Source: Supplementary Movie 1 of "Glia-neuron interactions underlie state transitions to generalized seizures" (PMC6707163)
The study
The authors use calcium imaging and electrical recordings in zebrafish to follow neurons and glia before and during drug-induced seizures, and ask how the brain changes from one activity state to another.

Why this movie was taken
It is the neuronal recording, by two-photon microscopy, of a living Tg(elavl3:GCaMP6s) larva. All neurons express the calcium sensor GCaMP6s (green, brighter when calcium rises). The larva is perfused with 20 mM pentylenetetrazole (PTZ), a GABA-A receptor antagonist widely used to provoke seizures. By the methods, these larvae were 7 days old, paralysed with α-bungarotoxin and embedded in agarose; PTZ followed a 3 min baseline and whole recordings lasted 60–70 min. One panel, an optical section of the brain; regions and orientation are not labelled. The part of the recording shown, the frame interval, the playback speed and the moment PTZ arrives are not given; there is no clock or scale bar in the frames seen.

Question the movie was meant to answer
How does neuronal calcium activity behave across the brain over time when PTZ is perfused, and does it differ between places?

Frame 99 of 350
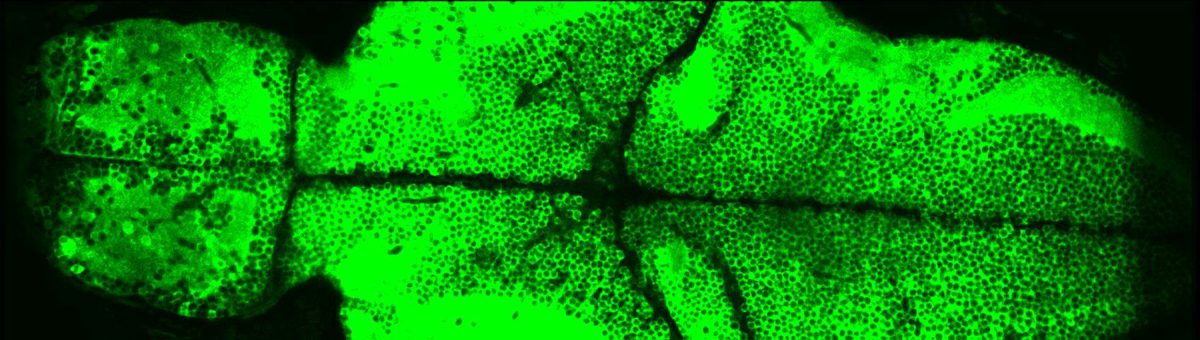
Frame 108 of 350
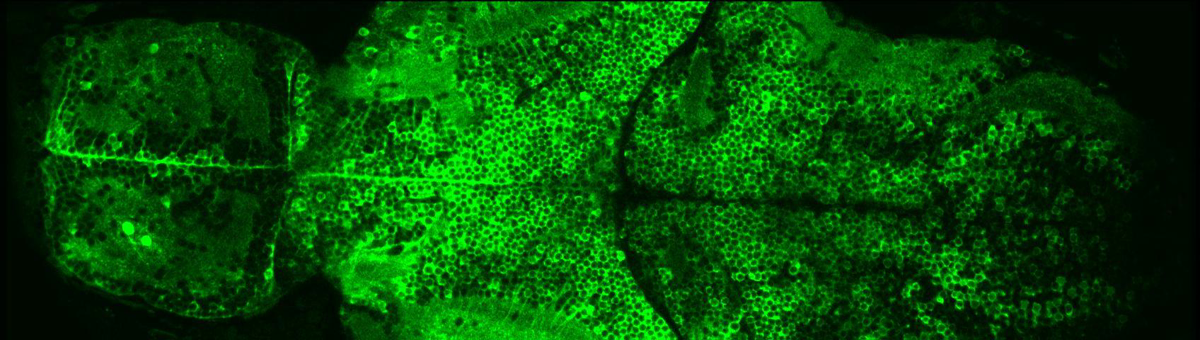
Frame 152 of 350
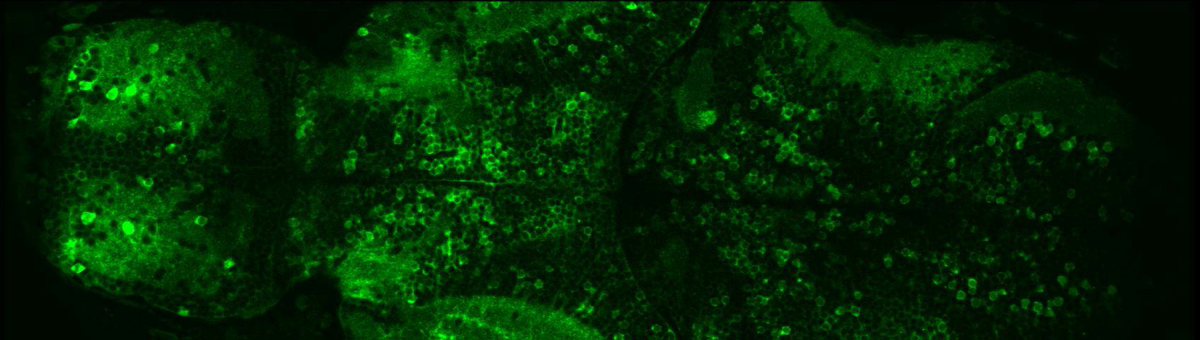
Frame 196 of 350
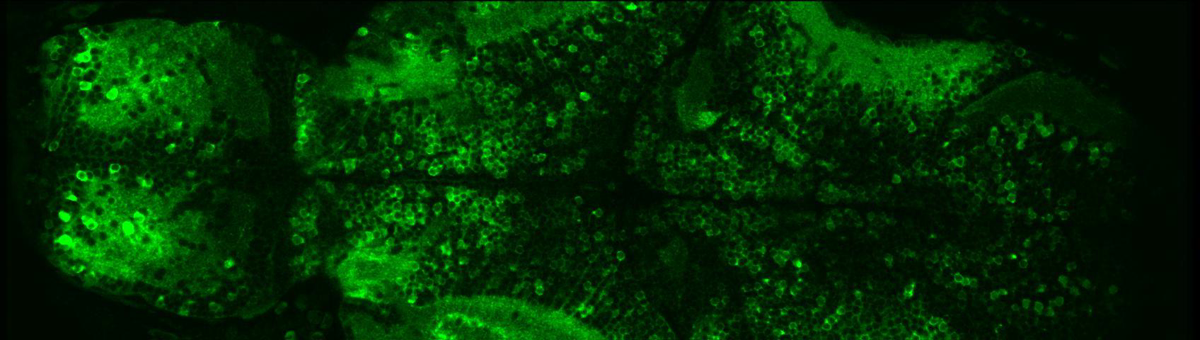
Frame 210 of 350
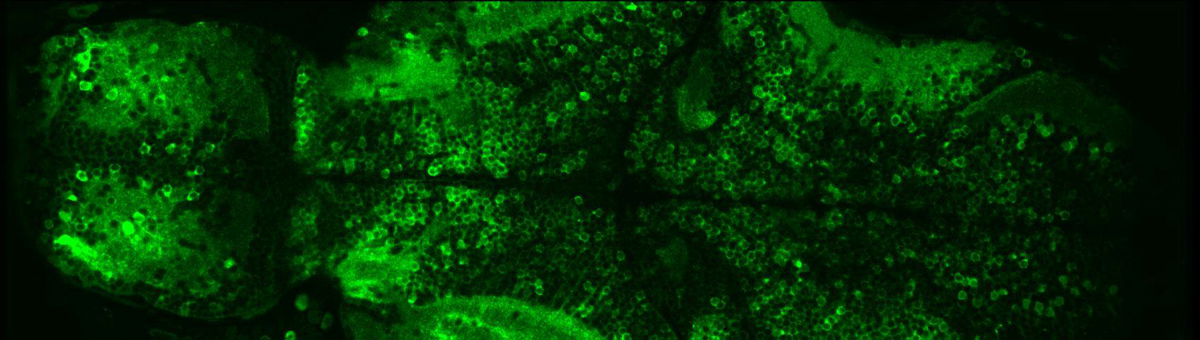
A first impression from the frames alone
Extended glia-like waves are absent from later discharges although neurons are still massively recruited. Seen: the first two generalised discharges bring a bright midline line with branches (100-108, 212-220). At 242, 265 and 350 the caudal telencephalon is again packed with active rings, but the telencephalic midline between them is dark. Only a short diencephalic-midbrain segment remains. Inference: the glial response may be depleted (calcium stores, receptor desensitisation, modulator release), uncoupled, or too brief for this frame rate. The loss falls in the same period as the change from widely spaced discharges to frequent bursts, so failing glial buffering could contribute, or both could follow from prolonged hyperactivity.

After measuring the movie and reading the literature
Glial waves fade during late, frequent seizure bursts
In zebrafish larvae given a seizure drug, midline support cells light up strongly with the opening brain-wide seizures but, along much of the midline, hardly respond to the later frequent bursts although neurons still fire; the source paper plots this without discussing it.

What could not be shown comes first. Whether glia respond less at equal neuronal drive is only partly tested: summed brain-wide activity is lower in every late discharge (106-365 against 559-587). Mechanism, and any effect of glia on the faster rhythm, are untested. Each movie is one fish.

Radial glia line the ventricles of the larval zebrafish brain. In this neuronal-sensor movie a bright midline with fine branches appears in one large preictal wave and in the first two generalised discharges. It looks like glia that also carry the sensor; this is inferred from shape, slow timing and likeness to the glial movie.

The first reader saw correctly. The rostral telencephalic line rises by 127, 158 and 148 grey levels in 3 of 3 early events, and by 1 to 17 in 14 of 14 late ones. Its resting level and the surrounding cell pattern are stable, so drift and bleaching do not explain it. 'Massively recruited' needs narrowing: only three independent late bursts match first-seizure strength in caudal telencephalon. In those three, tissue near the silent line was also as active as in the first seizure, yet the line rose only 9 to 17. The diencephalic-midbrain line keeps smaller, irregular responses on a raised baseline.

The glial movie in PTZ repeats a loss in another place. Its diencephalic-midbrain midline rises by up to 73 before seizures, 100 and 64 in the first two, and 6 to 21 in 10 of 10 late events, while tissue beside it rises 59 to 123. Neighbouring neurons stay in plane, though a small axial shift of the thin midline remains possible. Its rostral cluster still responds in at least 4 of 10 late events, so the regional order does not repeat. With pilocarpine, glia respond in 2 of 2 well-spaced seizures, but that recording has no frequent-burst phase.

I conclude that glial calcium responses really shrink in the burst phase of these two fish. Reduced responsiveness and weaker, interictal-like drive are both live. Rodent and guinea-pig work showing astrocytes engaged by ictal but not interictal discharges (PMC2854117) favours the second; the three matched bursts favour the first.

The source paper already plots the core result: Fig. 5e, 'Late ictal', has a nearly flat glial trace beside a neuronal burst. The text discusses only simultaneous onset, and the Discussion places glial fatigue before the first seizure. What is left is the explicit, counted amplitude loss and its telencephalic extent in one fish.

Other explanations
1. Late events are briefer or weaker brain-wide, interictal-like, and so recruit glia less (about 0.4; may coexist with reduced responsiveness). For: summed whole-brain drive 106-365 against 559-587; ictal but not interictal discharges raise astrocyte calcium in rat and guinea-pig tissue; neurons are also smaller in Fig. 5e 'Late ictal'. Against: three late bursts match local drive without a rostral response; the frame-37 wave and most Movie 2 preictal waves are large with little neuronal activity.
2. Midline surface leaves the plane (about 0.03 Movie 1 telencephalon; about 0.15 contributing in Movie 2). Against: checks. For, Movie 2: 1-3 px local shift, and the midline drops slightly below its start (40 to 36). A small axial shift affecting only the thin midline is not excluded.
3. Masking by bright neurons or display saturation (under 0.05): the rostral line is dark (about 35-57), not hidden. Saturation does limit the Movie 2 rostral cluster.
4. Too brief for the frame rate (under 0.05): early waves last many frames.
5. Ceiling from already raised glial calcium (about 0.15 for Movie 1 diencephalon-midbrain; excluded in rostral telencephalon, whose resting level is unchanged).
6. Reduced modulator drive, such as noradrenaline: cannot be tested here.

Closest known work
Nearest: PMC6707163 (source; opened). Same drug, glial line and phenomenon, plotted in Fig. 5e. Left as new: the amplitude loss being stated and counted event by event, and its extension to rostral telencephalic midline in one fish.
PMC2854117 (opened, passages): ictal but not interictal discharges activate astrocytes in rat slices and isolated guinea-pig brain. Same: bursts without glial calcium, by event type. Differs: repeated ictal discharges were reproducible; no progressive loss in the passages read.
PMC4471369 (opened, passages): astrocyte synchronisation in rat slices stays about 50, 45, 44% over three seizure-like events; little loss, slower events.
PMC9297858 (opened, passages): eaat2a mutant zebrafish, same glial reporter; glia quiet between and strong during seizures; no late-burst loss in the passages.
PMC6028739 (search result only, not opened): reduced astrocyte calcium activity in slices 2-4 weeks after status epilepticus; much slower time scale.

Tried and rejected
Line-minus-flank ridge index: misleading in the telencephalon, where branches and neurons brighten the flanks; absolute line rise used instead.
'All late glial responses vanish': rejected (Movie 1 diencephalon-midbrain, Movie 2 rostral cluster).
'Neurons at full strength in every late discharge': rejected, 3 of 13 independent events in caudal telencephalon.
Time-since-last-wave refractoriness alone: does not fit Movie 2 preictal waves.
My earlier suspicion that drift largely explains Movie 2: weakened by local alignment.
Movie 3 as control: midline not resolvable.
Six searches found no separate paper on progressive loss of glial calcium waves within a seizure series; they cover only titles and abstracts of open papers.

